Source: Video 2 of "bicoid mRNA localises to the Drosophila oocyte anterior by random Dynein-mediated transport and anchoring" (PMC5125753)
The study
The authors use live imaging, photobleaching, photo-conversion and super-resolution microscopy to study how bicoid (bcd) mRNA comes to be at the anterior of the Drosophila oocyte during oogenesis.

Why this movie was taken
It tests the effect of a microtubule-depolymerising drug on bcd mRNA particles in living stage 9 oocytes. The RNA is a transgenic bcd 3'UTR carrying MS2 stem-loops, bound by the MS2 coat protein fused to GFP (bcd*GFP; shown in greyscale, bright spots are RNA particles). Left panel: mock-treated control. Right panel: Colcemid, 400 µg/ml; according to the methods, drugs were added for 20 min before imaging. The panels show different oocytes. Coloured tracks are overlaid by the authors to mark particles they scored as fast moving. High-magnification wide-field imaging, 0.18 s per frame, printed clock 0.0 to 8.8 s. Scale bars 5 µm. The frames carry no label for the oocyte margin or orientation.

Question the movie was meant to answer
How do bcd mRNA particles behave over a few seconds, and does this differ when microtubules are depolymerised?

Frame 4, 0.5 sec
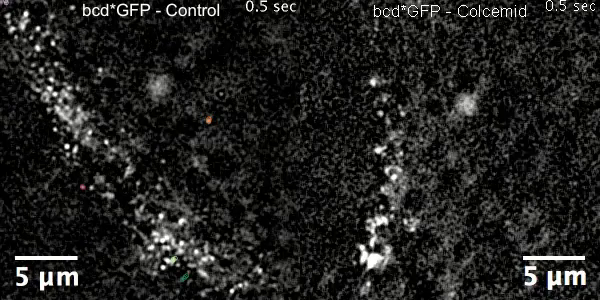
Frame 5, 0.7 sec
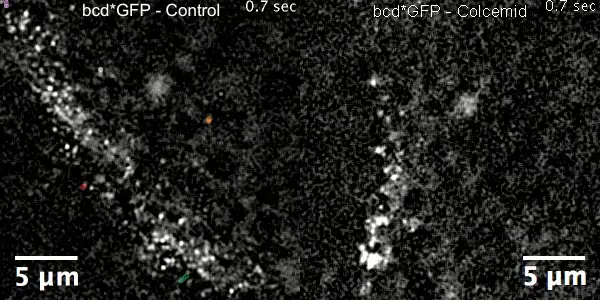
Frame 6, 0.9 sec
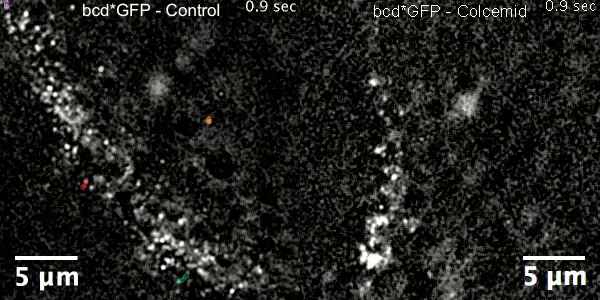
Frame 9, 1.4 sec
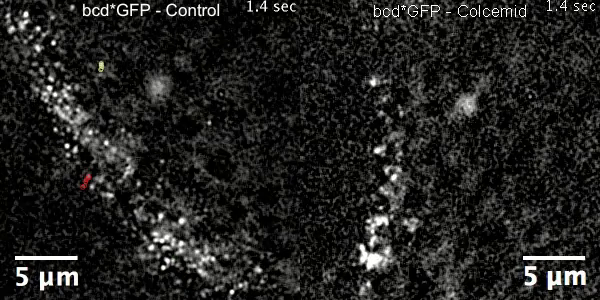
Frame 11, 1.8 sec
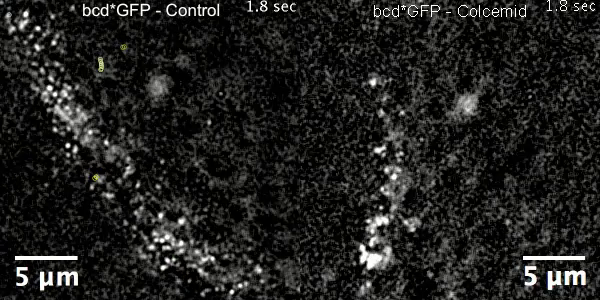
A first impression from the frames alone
Runs called 'toward' and 'away' mostly share one absolute heading, from the darker flank to the hazier flank. Seen: both runs of the particle that halts at the band's edge, its neighbour about 0.5 µm away, the 6 µm run and the earlier 2 µm run all head within roughly 30 degrees of one another. They count as 'toward' or 'away' only because they lie on opposite sides of the band. The slower 2 µm outward run and the far-flank mover at the end also have a component in this sense. The clear long exception is the slow inward mover of 3.8-8.3 s; a few short tracks also oppose it or run along the band. Inference: my notes' 'mixed polarity' may hide a locally biased microtubule array crossing the band. If the darker flank is nurse cell cytoplasm this would be import; if the whole band is oocyte, it would be outward traffic from the cortex. Different speeds and independent stops argue against flow. Few tracks and author selection limit this.

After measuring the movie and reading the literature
RNA particle runs near margin go both ways
A few of the longest bicoid RNA runs in this one control egg cell head away from its front edge, but over all 24 measurable marked runs the split is nearly even (13 away, 11 toward), in line with what the source paper reports.

Untested first: this movie has no microtubule marker and covers one control oocyte for 9 s, so neither track polarity nor a shared array can be shown.

The first reader noticed that several bicoid RNA runs in the control oocyte, called 'toward' or 'away' from the bright band, point the same way. For the five main runs named this is right: three at the dark edge of the band, the 6 um run and an earlier 2 um run head between 47 and 85 degrees. Two others named lie at 18 and 6 degrees, and one long run goes the opposite way.

It is not true of the marked runs as a whole. Figure 1-figure supplement 1A shows this same oocyte with the anterior margin drawn along the dark flank, so the band is inside the oocyte. Measured against that curved margin, 13 of 24 tracks have a posterior and 11 an anterior component. So the runs away from the dark flank are movement within the oocyte, not import, apart from one short track that starts at the drawn line.

Some results point the other way. Among runs of at least 1 um, 8 of 9 are posterior (p=0.017); tests against a straight normal and weighted by length also fall below 0.05; the cleanest tracks lean 10 to 4 (p=0.057). These cuts came after seeing the data and were not corrected. Three of the long runs share one site about 1 um wide; counted once, 6 of 7 remain (p=0.067). Runs shorter than 1 um lean the opposite way, 5 to 10. Neighbouring runs are not robustly aligned.

An automatic search found 16 candidates in control and none in the Colcemid panel. They split 10 to 6; the seven off any recovered track split 4 to 3. Synthetic movers show that it finds bright particles without directional loss but misses dim ones. Drift is below half a pixel. In Video 1, one other oocyte, the split is 10 to 11.

The best explanation is the paper's own: bidirectional runs on a weakly polarised network. Its 1181 runs split 52.6% anterior to 47.4% posterior, with a slight excess away from the anterior in the first 5 um. Dynein as motor is the paper's result, not tested here. Modelling predicts local order in such a network (PMC4580948). A briefly shared lane at the edge site remains possible. A biased array crossing the band is not supported, although 24 tracks cannot exclude a modest bias.

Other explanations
Rivals 1 and 5 can hold together with the best explanation; their figures are not exclusive shares.
1) One lane: the three edge runs share a microtubule or small bundle at one site about 1 um wide. About 50%. For: 3 of 3 runs there head 47-82 deg at 0.5-7.6 s. Against: 35 deg spread, no microtubule label, possibly the same particle resuming.
2) A locally biased array across the band (the first reader's inference). About 12%. For: 8 of 9 runs >=1 um and the straight-normal tests. Against: 13 vs 11 over all tracks, 5 vs 10 for runs <1 um, 9 vs 7 for runs starting <5 um from the margin; no robust neighbour alignment; not in Video 1.
3) Import from nurse cells. About 3%. The authors' line puts the band inside the oocyte and the dark flank outside its anterior. 1 of 24 tracks starts at that hand-drawn line (-0.1 um).
4) Flow or drift. Under 2%. Drift <=0.4 px; opposed runs in the same oocyte.
5) Selection in marking. Likely contributes, about 50%. Methods say all visible moving particles were tracked manually, yet 7 of 16 automatic candidates carry no recovered track; some of the 7 may be false or missed by my colour extraction.

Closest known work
Nearest is the source, PMC5125753 (opened in passages and figures): same runs drawn, same mixed directions, with a small excess away from the anterior in the first 5 um. It pools oocytes; only co-alignment within one oocyte is left over, and that is not established here.
PMC2585615 (opened in passages): oskar mRNA moves in all directions with a slight posterior bias on a weakly polarised cytoskeleton; kinesin, different RNA.
PMC4580948 (opened in passages): model with local order in the oocyte microtubules and mean anterior orientation pointing posteriorly; a simulation, not bcd runs.
PMC8896832 (abstract only): cortical dynein moves microtubules from nurse cells to oocyte; relevant only to the import rival.

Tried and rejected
Heading tests at five length cut-offs, axial alignment (p>=0.22 at every cut), best 60-degree window, length weighting, neighbour alignment; repeats against the curved margin, without the 6 um run, without repeat edge runs, by track quality and by distance. The straight-normal p values below 0.05 were not kept as evidence of a bias because they weaken with the curved margin and with the edge runs counted once. A first tracker returned no output; a second re-found too few marked runs; the third was used and tested with synthetic movers.

